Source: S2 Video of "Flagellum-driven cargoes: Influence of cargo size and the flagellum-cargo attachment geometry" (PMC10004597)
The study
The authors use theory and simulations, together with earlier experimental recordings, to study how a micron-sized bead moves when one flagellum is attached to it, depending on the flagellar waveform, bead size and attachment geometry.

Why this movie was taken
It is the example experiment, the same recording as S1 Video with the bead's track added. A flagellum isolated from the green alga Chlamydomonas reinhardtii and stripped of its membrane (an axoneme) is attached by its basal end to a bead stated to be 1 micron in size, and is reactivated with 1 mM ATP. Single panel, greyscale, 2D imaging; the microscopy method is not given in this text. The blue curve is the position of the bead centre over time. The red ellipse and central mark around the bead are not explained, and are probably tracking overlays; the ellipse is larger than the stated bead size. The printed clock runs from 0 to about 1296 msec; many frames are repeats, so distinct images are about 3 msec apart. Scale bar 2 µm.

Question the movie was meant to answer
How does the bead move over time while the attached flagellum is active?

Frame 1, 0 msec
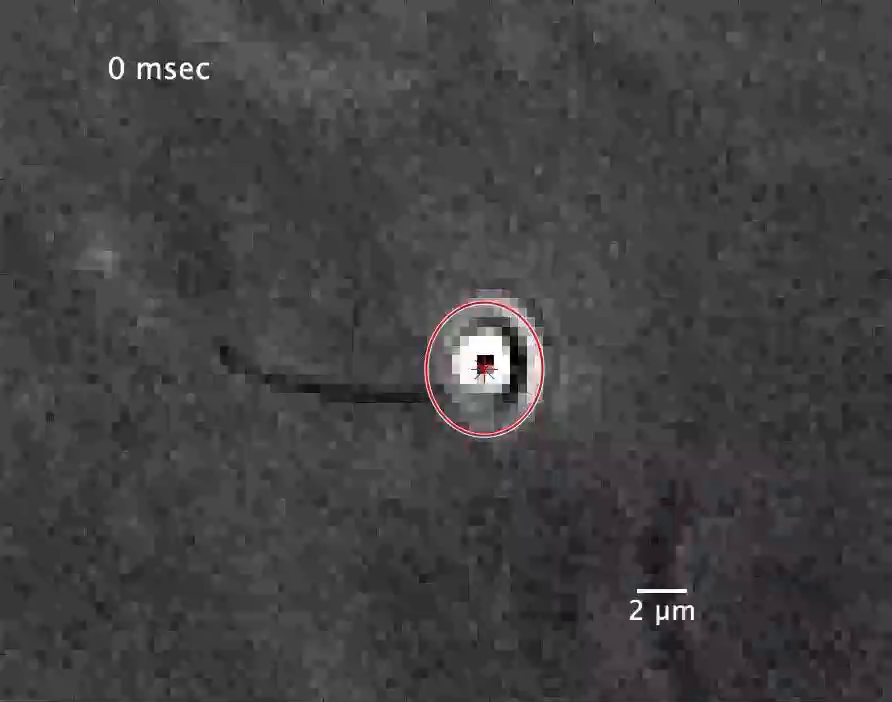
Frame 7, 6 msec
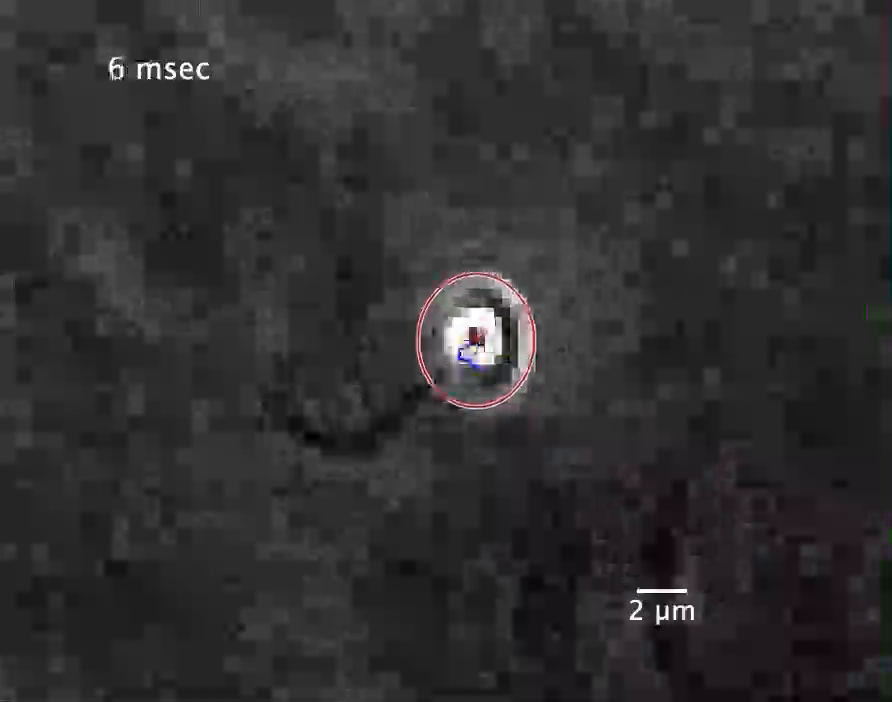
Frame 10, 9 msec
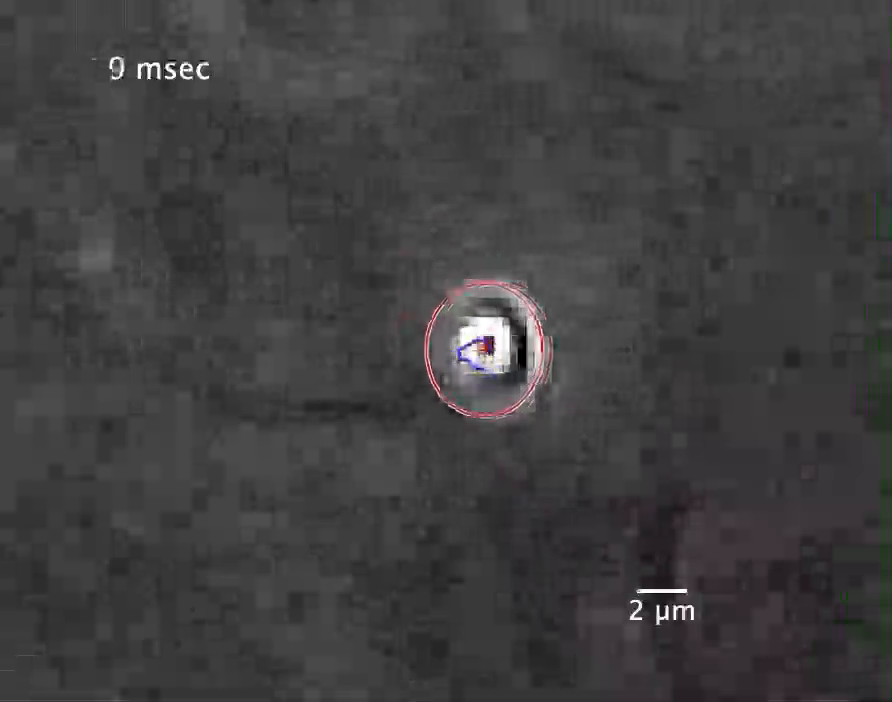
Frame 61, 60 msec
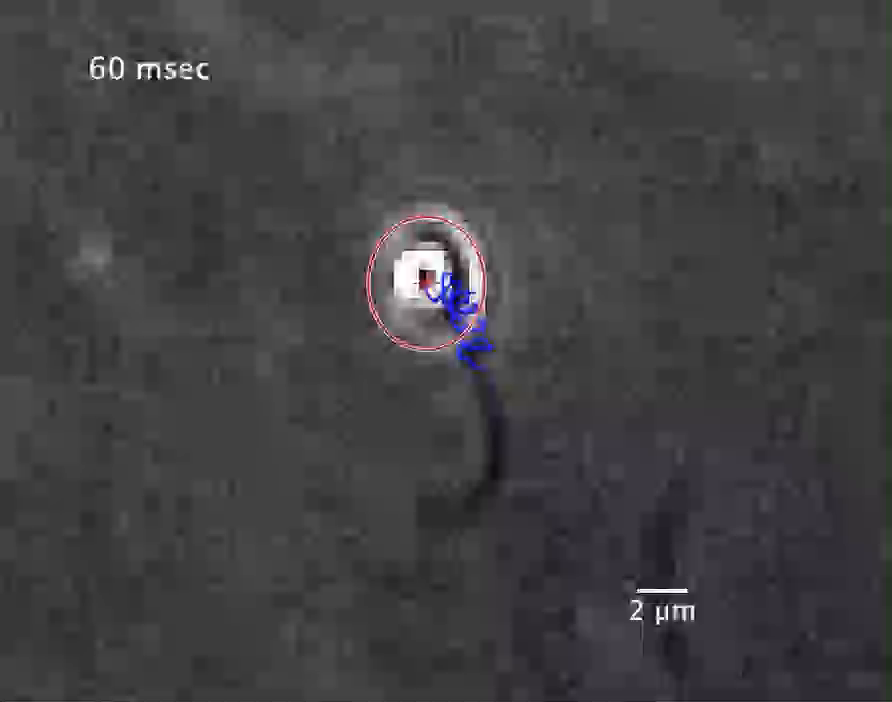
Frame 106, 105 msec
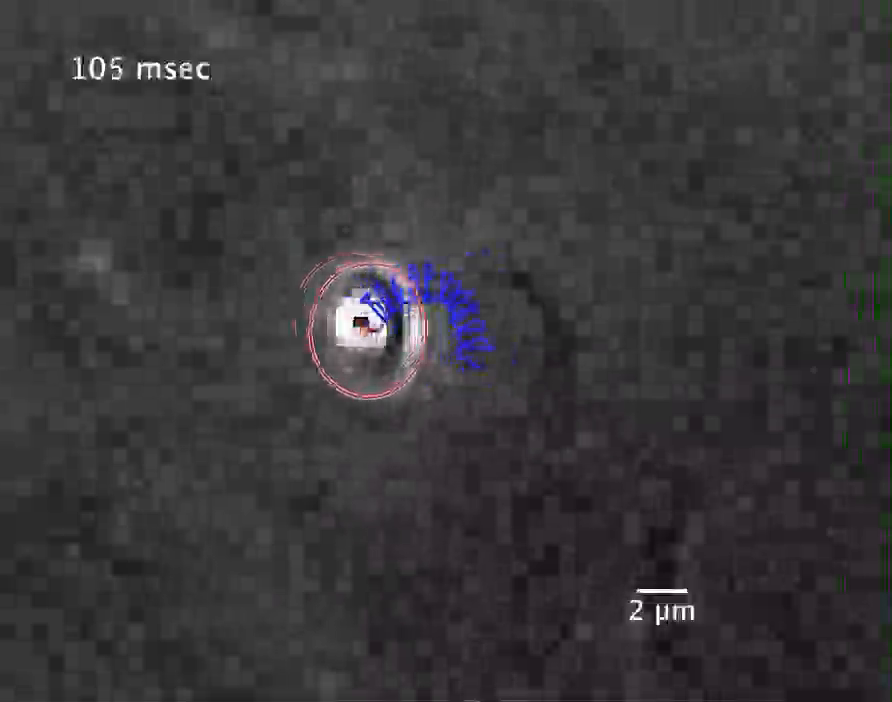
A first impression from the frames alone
The circle migrates about 5 µm, mostly in one direction, and bead speed rises and falls once per lap. Seen: the loops stay about 5 µm across while their centre moves roughly 5 µm. The beat-averaged speed is higher when the bead heads along the shift (up to about 65-70 µm/s) and lower against it (about 40-50 µm/s). The background speck moves only about 1.5-1.7 µm, in a partly different direction. Inference: a translation is added to a steadily turning swimmer, but uniform fluid or stage drift would move the speck and the loops equally. Sheared flow at different depths, a tilted beat plane near a surface, or a once-per-lap change in stroke could all contribute. The notes do not settle the cause, and a planar axoneme-bead model with fixed geometry predicts closed circles.

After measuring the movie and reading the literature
Circling bead's loop slides about 5 µm sideways
In one recording, a bead pushed in circles by a single isolated algal flagellum did not return to the same place: its loop slid about 5 µm in roughly one second, and in the four full laps the bead was faster when heading along the slide; the cause is not established.

A single Chlamydomonas axoneme pushes a bead in counterclockwise loops. The first reader said that the loop slides about 5 µm and that speed rises and falls once per lap. Both are there, in one bead and one recording. What cannot be settled comes first: the files hold no tracer beads at the bead's depth, no height measurement and no second pair, so the cause is untested.

I tracked the overlay ellipse in every kept frame and corrected a vertical stretch of about 13%. Loops are 4.6-5.1 µm across. The one-lap mean centre moves 4.95 µm in 1.04 s, first left, then increasingly downward. In 4 of 4 full laps the bead is faster along the shift (57-67 µm/s) than against it (41-48); the partial fifth lap is reversed.

Did the whole picture move? A dark bar stays put to 0.1 µm, so stage drift is unlikely unless the bar is dirt in the optics. A speck and a defocused ring move 0.8-0.9 µm, mostly left. That allows weak flow, but also diffusion, and is a fifth of the loop's shift. The loop stops moving left while they continue, so one uniform flow fails.

Carrying and self-generated drift leave different marks. Carried circles should have speed amplitude equal to the drift and slower turning when heading downstream. A swimmer that speeds up once per lap should have amplitude twice the drift and uniform turning. The data show 1.2-1.45 and mostly weak heading modulation. With noise matched to the measured heading scatter, a half-and-half mixture came near the data in 50 of 600 simulations, speed modulation in 24, pure carrying in 3, and no drift mechanism in none. Against this, doubling the noise blurs the separation (35, 34, 19 and 0), one detrending of the first 1.05 s gives heading modulation near carrying, and a second-harmonic test was not decisive. Slow beat fluctuations were not simulated.

Beat frequency, 110 Hz, hardly changes within a lap, but the tangential tooth amplitude changes 18%, so a stroke change is not excluded. Closeness to glass or tilt is inferred; the authors only say that the swimmer goes slightly out of focus.

The paper plots this drifting track in Fig 1B and calls it "helical-like"; Fig 8 and the supplement add no drift measurement. PMC8323821 already says that an isolated flagellar apparatus on a curved path does not return to its start because its beat varies. So the slide is ordinary and already in print. What is left is a small, unexplained speed pattern in one bead.

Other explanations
(1) Pure carrying by slow flow at the bead's depth, about 15%. For: speck and ring also move left while the dark bar is still. Against: about five times less motion; heading lacks the expected modulation (3/600 runs near the data); loop stops moving left while speck and ring continue. Small particles also diffuse about 1 µm in a second (established physics), so this is weak evidence of flow either way.
(2) Random wandering, about 15%. Simulated with noise matched to the heading scatter, drift as large as measured occurred in 1/600 runs (13/600 at double noise) and never with all three statistics. The noise model is simple (white rotational and Brownian); slow beat or speed fluctuations are not in it, and the turning drift direction and reversed last lap fit an unsteady swimmer.
(3) Stage drift or tracking artefact, below 5%: the dark bar is stationary (unless it is dirt in the optics) and the shift is many camera pixels.
(4) Pure once-per-lap turning change, below 5%: it predicts almost no speed change.

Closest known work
PMC10004597 (source, opened): same track plotted and called helical-like; no centre-drift or lap-locked speed measurement seen.
PMC8323821 (nearest independent paper, opened in passages): isolated Chlamydomonas flagellar apparatus near a substrate; a swimmer on a curved path "does not return precisely to its initial position and follows a helical trajectory", because phase and amplitude of the curvature waves are dynamic. Same phenomenon; two flagella instead of axoneme plus bead. Left over: only the lap-locked speed with near-constant turning, in one bead.
PMC8249298 (opened in passages): near-planar asymmetric sperm beat gives circles, non-planar asymmetric beat gives helices; relevant to tilt.
PMC4924999 (opened in passages): static axoneme curvature about 0.25 rad/µm; not about drift.
PMC6668461 (search result only, not opened): bacteria at surfaces in shear flow; a lead.

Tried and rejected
Second-harmonic test of flow against intrinsic modulation: real part of V2/U 0.33-0.66, not decisive because other harmonics reach 2-2.7 µm/s. Axoneme angle around the bead: the blue track masks the axoneme on one side, so its once-per-lap fading in S2 is not evidence. S1 axoneme contrast varies within the lap but is affected by background subtraction. Bead focus against lap: overlay-confounded, and phases of most measures change between laps. The bandTL patch was discarded because it holds the printed clock; some background patches matched poorly or moved inconsistently.

